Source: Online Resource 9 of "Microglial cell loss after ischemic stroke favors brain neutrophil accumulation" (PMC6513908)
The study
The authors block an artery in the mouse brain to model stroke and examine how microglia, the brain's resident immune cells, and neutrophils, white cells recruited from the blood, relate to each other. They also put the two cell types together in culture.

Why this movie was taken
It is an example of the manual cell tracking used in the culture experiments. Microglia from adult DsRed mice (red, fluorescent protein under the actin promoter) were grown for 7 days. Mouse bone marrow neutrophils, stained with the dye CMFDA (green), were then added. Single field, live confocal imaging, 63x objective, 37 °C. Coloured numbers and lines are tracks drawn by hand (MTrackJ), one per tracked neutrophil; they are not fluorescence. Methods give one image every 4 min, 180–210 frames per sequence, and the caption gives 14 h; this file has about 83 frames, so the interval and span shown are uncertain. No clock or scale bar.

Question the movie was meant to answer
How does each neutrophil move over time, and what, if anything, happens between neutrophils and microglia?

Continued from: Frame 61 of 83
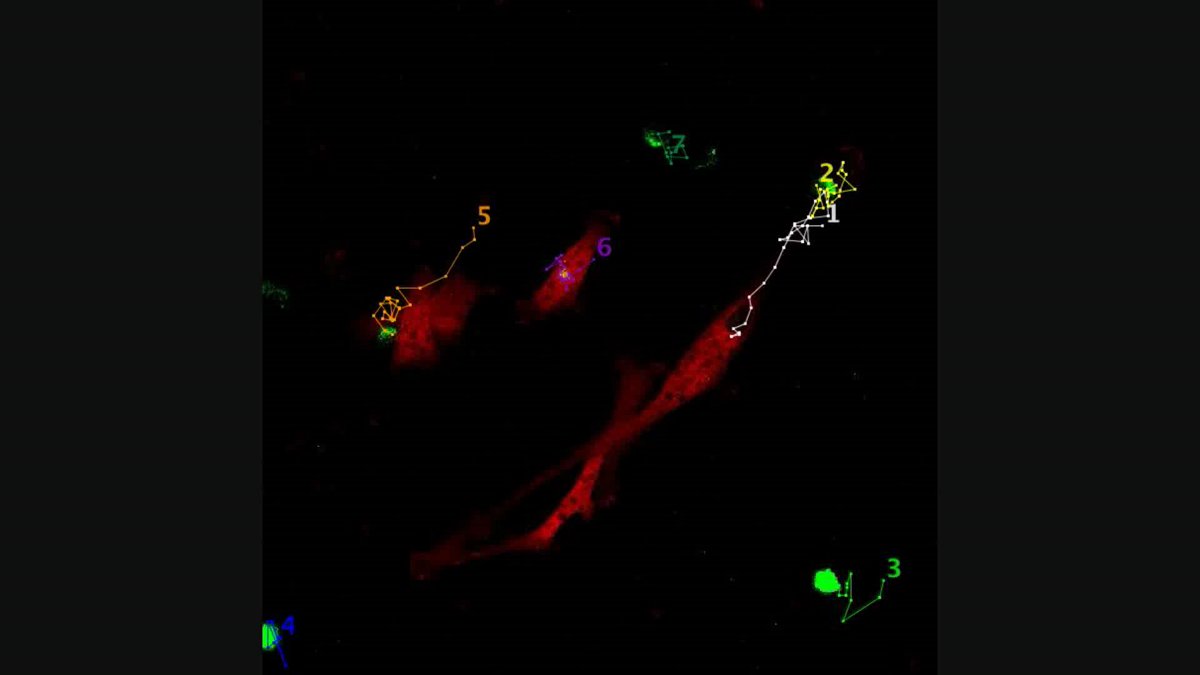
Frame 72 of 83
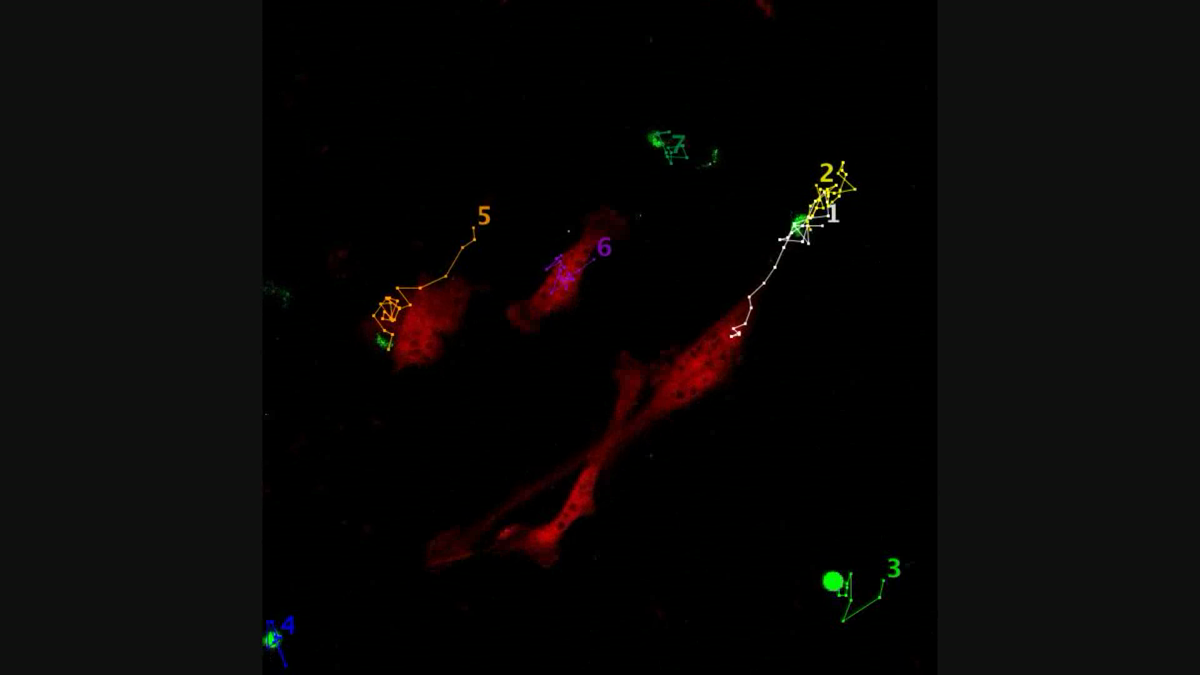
Neutrophil 2 now moves in along the large microglia's process, as neutrophil 1 did before it. The DsRed edge beyond it shows once more, farther out, and then disappears, while the stretch of process between neutrophil 2 and the cell body brightens. Neutrophil 2, already grainy, then travels about 20 µm along neutrophil 1's old path in some 35 min. The 3D reconstruction shows the process's far lamella shrinking at this time with neutrophil 2 still attached, so here retraction of the far end may help pull it; rearward actin flow or its own crawling remain possible. The microglia's leading tip lengthens and then draws back, and a clear gap remains.

The narrow space left by neutrophil 1 is no longer distinct, and small vacuoles stand out across the cell body. Phagosome shrinkage or fragmentation would fit, but so would a focal change.

Neutrophil 6's last CMFDA speck persists inside its microglia, then is lost, while that cell keeps opening and closing lamellae. Uptake evidently doesn't stop its probing. Dye quenching or breakdown is likely, though digestion remains unproven.

Neutrophil 5 dims, then returns as a crescent at its microglia's rim, still not clearly engulfed. Neutrophil 3, away from any microglia, rounds up and stays bright, so CMFDA loss isn't simply general bleaching.

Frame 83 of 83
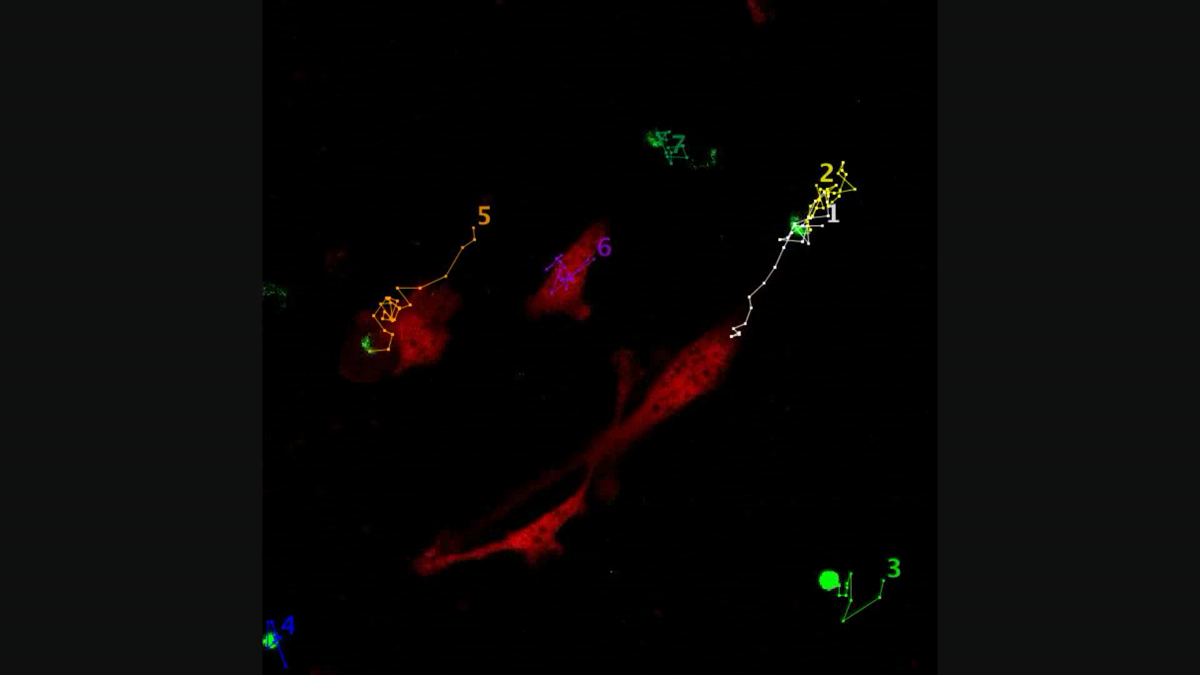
The large microglia does not complete a second capture within this movie. Neutrophil 2 stalls, jiggling in place, while the microglia's leading tip draws back by about 10 µm and widens the gap. The 3D reconstruction still shows neutrophil 2 on the extended process, so delivery has paused without release. A lull in actin flow or a firmer grip by the neutrophil would fit.

Neutrophil 5 may be passing from held to engulfed. Its microglia spreads a faint, rounded lamella at the late steps, and the shrunken, grainy CMFDA body shifts outward into it, with DsRed around it. Internal cargo would do this, but so would a neutrophil lying on or under the lamella, and no cup is resolved.

Neutrophil 6's CMFDA does not return, although its microglia still alternates lamellae between poles. The vacuole-bearing lower cell sends a long process along the large microglia's fainter one and thins its neck, supporting a second microglia.

The movie ends with neutrophil 1 as the clearest uptake, 6 probable and 5 unresolved, while neutrophil 2 waits on the process and neutrophil 3, away from microglia, remains round and bright.

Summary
Microglia probe with actin-driven processes and lamellae, and can hold and engulf neutrophils they touch. Times are frame numbers. The paper's clocked 3D reconstruction of the same field (Online Resource 8) shows the same events at 4.9 min per frame, so these 83 frames span about 6 h 40 min, not 14 h.

Neutrophil 5 crawled to a microglia by frame 6 and stayed at its rim. Neutrophil 6 overlapped a microglia from frame 1, but slid to its flank and back (frames 16–36) while the microglia repeatedly switched its protruding pole, so it was attached outside. Between frames 37 and 43 it became compact and surrounded by DsRed, probably engulfed; its CMFDA was gone by frame 72.

Neutrophils 1 and 2 sat along the large microglia's thin process, which in 3D passes both. Neutrophil 1 left 2 by frame 46, advanced along the process at nearly 1 µm/min, and was surrounded by DsRed at frame 53. Its CMFDA faded within about 15 min from a round, DsRed-free space, as expected of a phagosome. Neutrophil 2 later followed the same line, then stalled by frame 83. Neutrophils 3, 4 and 7 were never visibly captured.

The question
Partly answered. The tracks show varied motion: early crawling then confinement (5), sliding on a microglia then probable uptake (6), local zigzags then a straight approach and engulfment (1), partial approach (2), and mostly local wandering (3, 4, 7). Neutrophil 4 lies at the field edge, so its path is incomplete.

Uptake is clearest for 1 (frames 52–53), probable for 6 (37–43) and unresolved for 5 (83). 3D sections near frame 53 show 1 and 6 embedded in their microglia. The 3D record continues past this file and shows neutrophil 2 reaching the cell body and sinking in at about 9 h, so its stall was a pause. The movie does not show attraction, the force behind transport, or digestion: its plane hides depth, and dimming can come from focus. Seven tracks in one field cannot give rates, or show what microglial uptake does in stroke.

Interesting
First, neutrophil 1 travelled about 36 µm (frames 42–52) along a process that stayed extended past neutrophil 2, so the process may work as a conveyor rather than a shortening tether. Its speed is near the low end of rearward actin flow, 1–5 µm/min in other cells (PMC2518865), and below the 3–4 µm/min of a free neutrophil here. Moderate confidence: slow crawling along the process is not excluded. An actin label with flow imaging, beads in place of neutrophils, or inhibiting myosin II would test it.

Second, neutrophil 6 adhered reversibly for some 37 frames (about 3 h) before probable uptake, so binding and engulfment may be separate steps, perhaps awaiting an "eat-me" signal. Neutrophils 1 and 2 also stayed on the process for hours. Moderate confidence. Live annexin V imaging in three dimensions, with phosphatidylserine or integrin blockade, could separate them.

Third, CMFDA turned grainy in neutrophil 1 before uptake, but also in 2, 4 and 7 without visible engulfment by frame 83, while 3 stayed bright. Graininess might mark dying cells, with capture also requiring microglial access. Low confidence: 7 recovered once, and the 3D surfaces still show 2 and 7 as full bodies when this plane shows only grains, so depth explains part of it. Z-stacks with a death dye, neutrophil-only controls and a pH-sensitive label would distinguish focus, death and phagosome acidification.

